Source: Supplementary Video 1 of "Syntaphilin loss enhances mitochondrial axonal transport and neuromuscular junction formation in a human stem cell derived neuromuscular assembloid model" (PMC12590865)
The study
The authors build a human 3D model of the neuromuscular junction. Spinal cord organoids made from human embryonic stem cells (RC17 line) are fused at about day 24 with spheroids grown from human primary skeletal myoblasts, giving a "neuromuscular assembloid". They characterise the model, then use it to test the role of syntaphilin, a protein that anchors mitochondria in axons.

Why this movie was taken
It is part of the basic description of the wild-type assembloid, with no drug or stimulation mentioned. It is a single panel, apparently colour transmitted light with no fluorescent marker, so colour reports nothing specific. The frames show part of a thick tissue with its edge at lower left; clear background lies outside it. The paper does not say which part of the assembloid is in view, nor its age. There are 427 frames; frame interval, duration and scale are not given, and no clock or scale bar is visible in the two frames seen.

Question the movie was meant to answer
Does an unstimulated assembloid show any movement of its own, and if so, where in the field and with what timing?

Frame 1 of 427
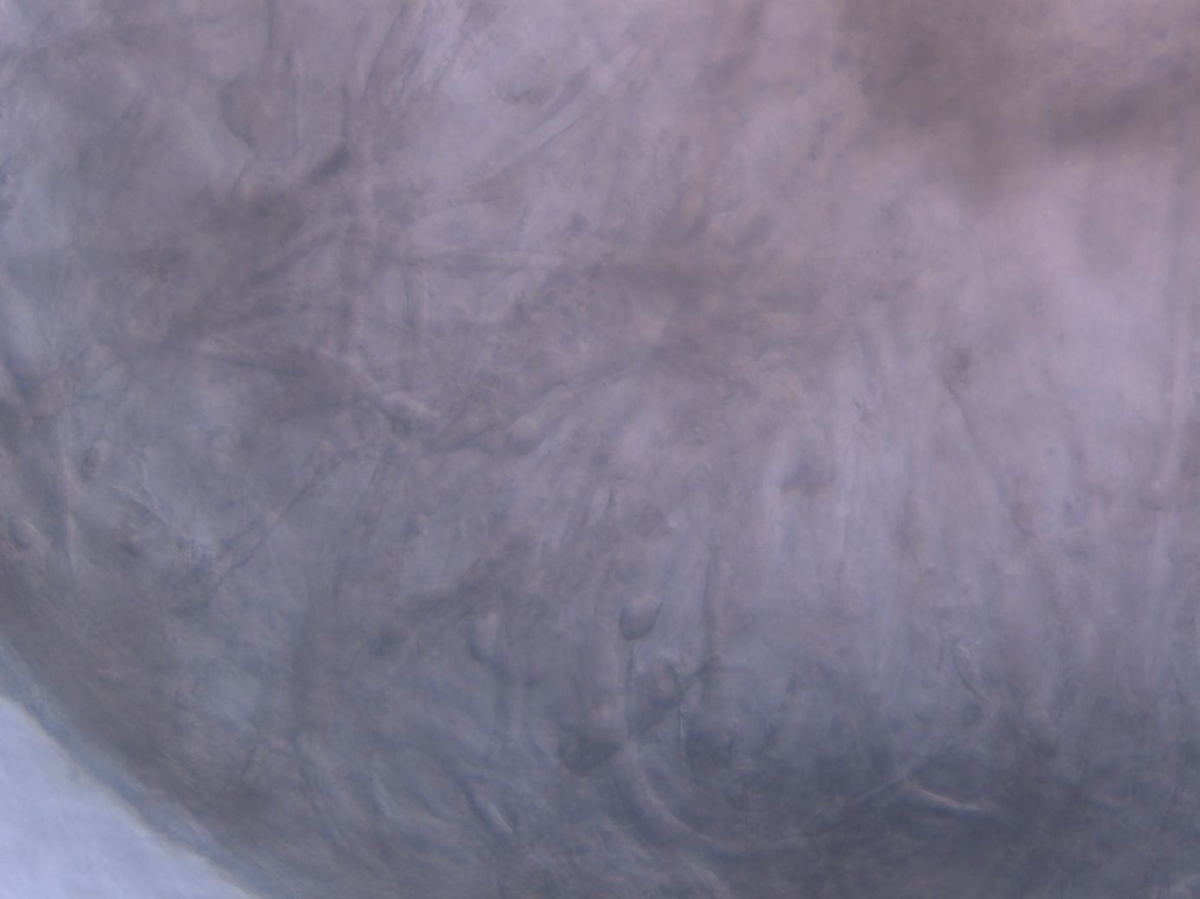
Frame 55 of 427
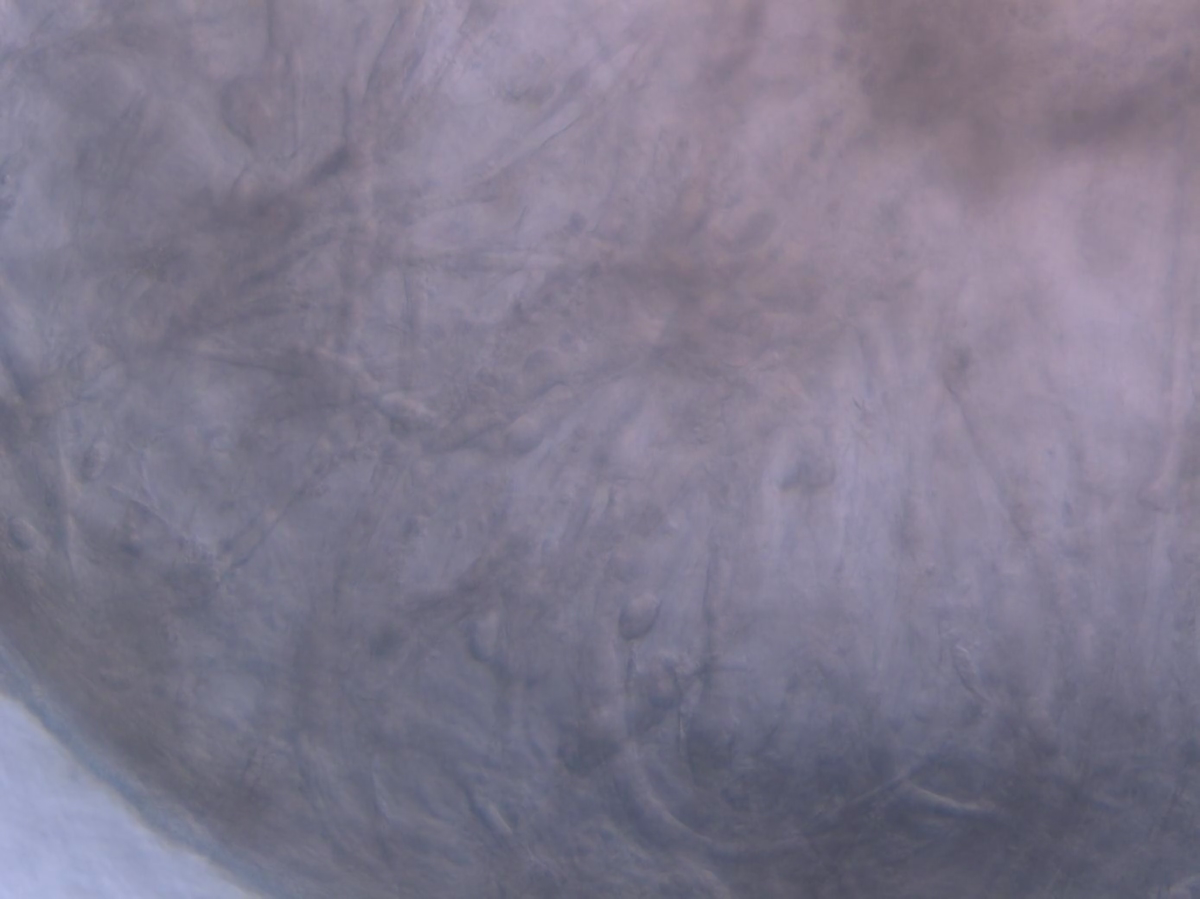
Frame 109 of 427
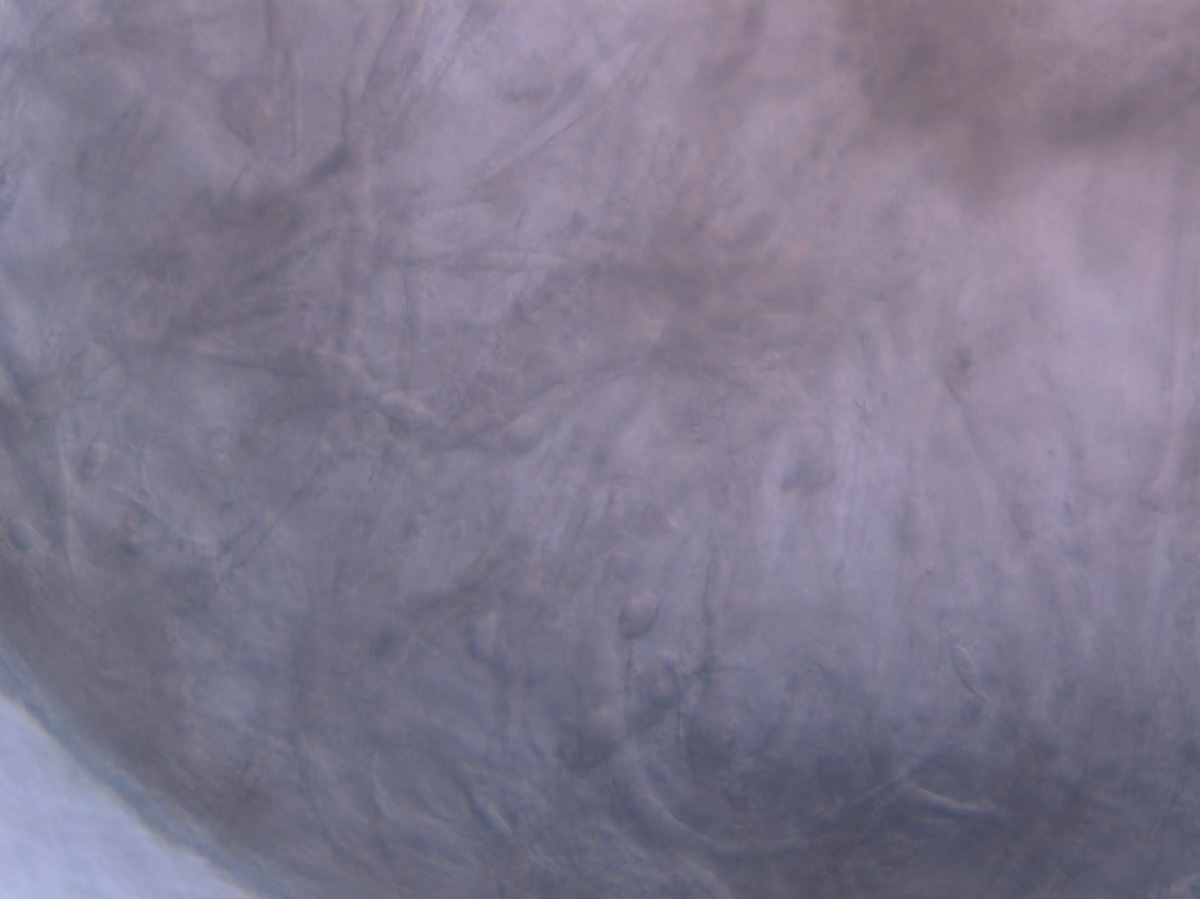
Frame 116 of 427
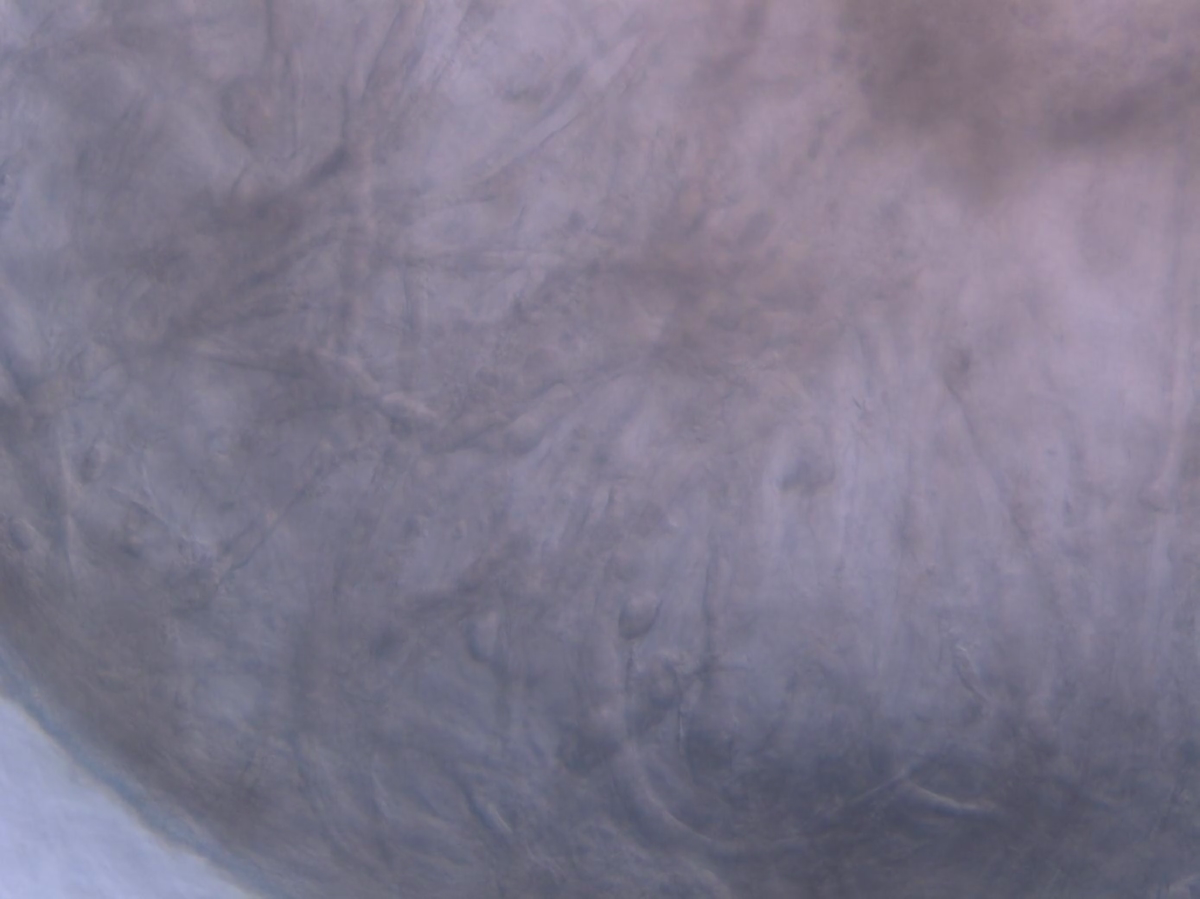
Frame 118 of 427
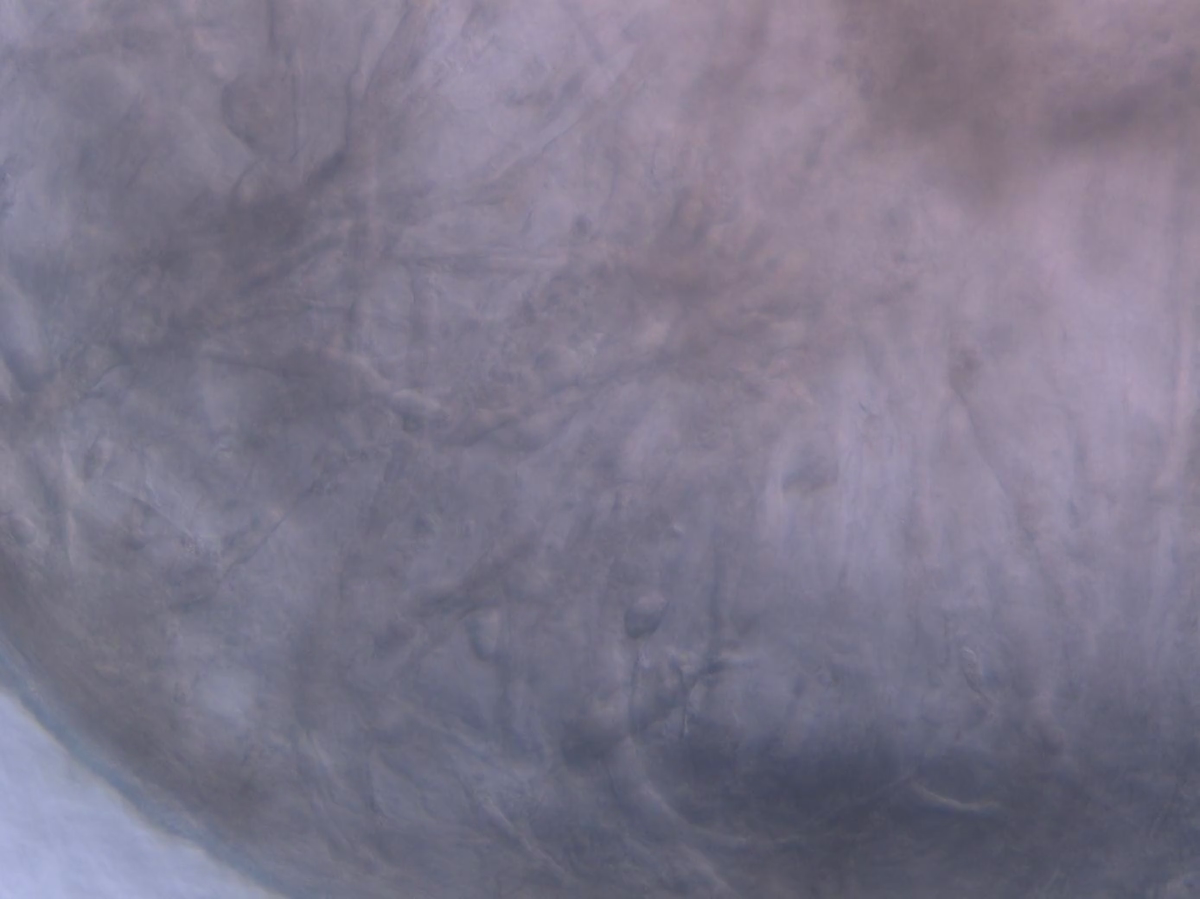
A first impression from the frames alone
The tissue cycles through build-up, held contraction, silence and renewed build-up. Both whole-field contractions follow rising local twitching and are followed by near silence (135-152, and about 322-345). Twitching is rebuilding at the end. A purely random trigger would not require a reset of all local groups. Inference: a relaxation-type cycle in which excitability accumulates, discharges and is depleted, as known for developing spinal networks with activity-dependent depression. Muscle refractoriness, calcium store depletion or stretch history could also silence the local groups. Two cycles cannot separate these or establish a period.

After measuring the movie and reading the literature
Lab-grown nerve–muscle tissue falls nearly silent after contracting
In one unstimulated lab-grown human spinal cord–muscle tissue, both of the two sudden, held contractions of the whole field were followed by near silence of the small local twitches, which then returned gradually at different times in different places; the cause is untested.

The causal part comes first because it is the weaker part. Nothing here records neurons, stimulates muscle or blocks a receptor during the silence, so the cause is untested. The one trigger test the movie allows went against the claim: twitching was at its run's maximum before only 1 of 2 contractions. The one comparable movie, Video 5 before curare, twitches continuously and shows no cycle.

What is seen is clear. This single human spinal cord-muscle assembloid moves in two ways. Mostly, small patches twitch. Twice, the whole field contracts in one frame (117 and 303), stays contracted for 16-18 frames and lets go in one or two. The two onsets have almost the same pattern (smoothed r 0.98), unlike ordinary twitches, so a knock to the stage is unlikely.

After both contractions twitching nearly stops: fewer than 3% of tiles move for 18 and 23 frames. Apart from the opening of the movie, no other such pause exceeds 3 frames. A few tiles show faint movement even then. Twitching returns over tens of frames, mainly by more sites and more twitches. It is staggered: different patches restart 20 to 86 frames after release. The first reader's cycle is therefore there, but build-up is not a simple ramp; after the first contraction it is quick recovery, a long plateau and a late rise. The silent opening hints at an earlier contraction, but the controls are nearly as similar.

One of eight movement components, at bottom centre, beats every 11-18 frames and speeds up in each of three runs; the other seven do not. It often beats with a left-edge site (r 0.47; shuffled limit 0.14), which could mean common nerve drive, a shared fibre or mechanical pull.

A shared spinal drive that discharges, is depressed and recovers is the best guess, at about 50%, because embryonic cord does this and the paper reports that curare stops contractions and muscle alone does not contract. Muscle or synapse fatigue, about 30%, explains the silence and staggered return nearly as well.

The paper states only that contractions occur and that curare stops them, with no timing. The nearest opened work is the review of embryonic cord episodes; organoid papers read in part do not describe the silence. What is left as new is narrow: two events in one human assembloid. Direct muscle stimulation in the silence, with calcium imaging over many cycles, would decide.

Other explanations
1) Muscle or nerve-muscle synapse fatigue after 16-18 contracted frames (transmitter, receptor or calcium store). About 30%. For: silence follows a held contraction; the hold sags before release in mean brightness; sites return at different times, as local recovery would predict. Against: nothing decisive. Whether fibres left out of the contraction also go silent was not tested.
2) Stretch or mechanical coupling. About 12%. For: displacement spans the field. Against: tissue is close to its relaxed position by 141-152 (tone index 0.07 at 134-136, 0.006 at 141-152), within the silence. A small residual tail remains early.
3) Chance coincidence of pauses: about 2%. Other quiet runs are at most 3 frames apart from the opening.
4) Artefact: about 3%. The motion is internal and repeated in pattern. The background corner was not flat: mean frame difference 0.31-0.69, highest in 91-116, but 0.54 and 0.40 in the contractions, when tissue was 1.66 and 1.64, so it does not explain them.
5) Outside disturbance triggering the contractions: about 3%; none is mentioned.

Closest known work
Nearest opened: PMC3625830, review of embryonic hindbrain and spinal cord activity. Same: episodes followed by activity-dependent depression, gradual recovery and explosive recruitment; large network-wide and smaller local episodes in mouse cord. Left as new: seeing a like sequence as muscle movement in a human assembloid, in one movie with two contractions, cause unknown.
PMC10730704 (opened), human self-organising neuromuscular culture: synchronous, neuron-driven, curare-blocked contractions; no post-contraction silence in passages read.
PMC13337066 (opened), human neuromuscular organoids: 10-min contraction traces; no silence in passages read, but its trace figure was not seen and could show one.
PMC8346474 (opened), human sensorimotor organoids: curare- and botulinum-blocked contractions, counted by site and frequency; no cycle in passages read.
PMC7064368 (opened), neuron-muscle strips: rhythmic spontaneous contraction, synchronous neural bursts.
PMC7198714 (not opened; abstract): network bursts in rodent spinal cultures.

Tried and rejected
Fixed twitch threshold for contraction: not supported, at its maximum in 1 of 2. Slow rise of muscle tone: not supported; index near -0.02 in build-up, 0.007 in 281-301. Ordered recovery of tiles: rank correlation 0.63, 0.47, 0.49 across runs, but strongly moving tiles cross threshold earlier (rho -0.37 to -0.75). Named components do not return at fixed delays (one took 31, 56 and 81 frames). All groups independent: rejected for the bottom-centre and left-edge pair only. Speeding-up as a general feature: seen in 1 of 8 components. First Video 5 tile analysis was invalid (black margins) and was redone inside the muscle outline. Component peaks depend on chosen thresholds. From the first version of this report I withdrew that barely moving tiles also go silent (not tested), that sites return together (they do not), and that the background corner is flat (it is not).

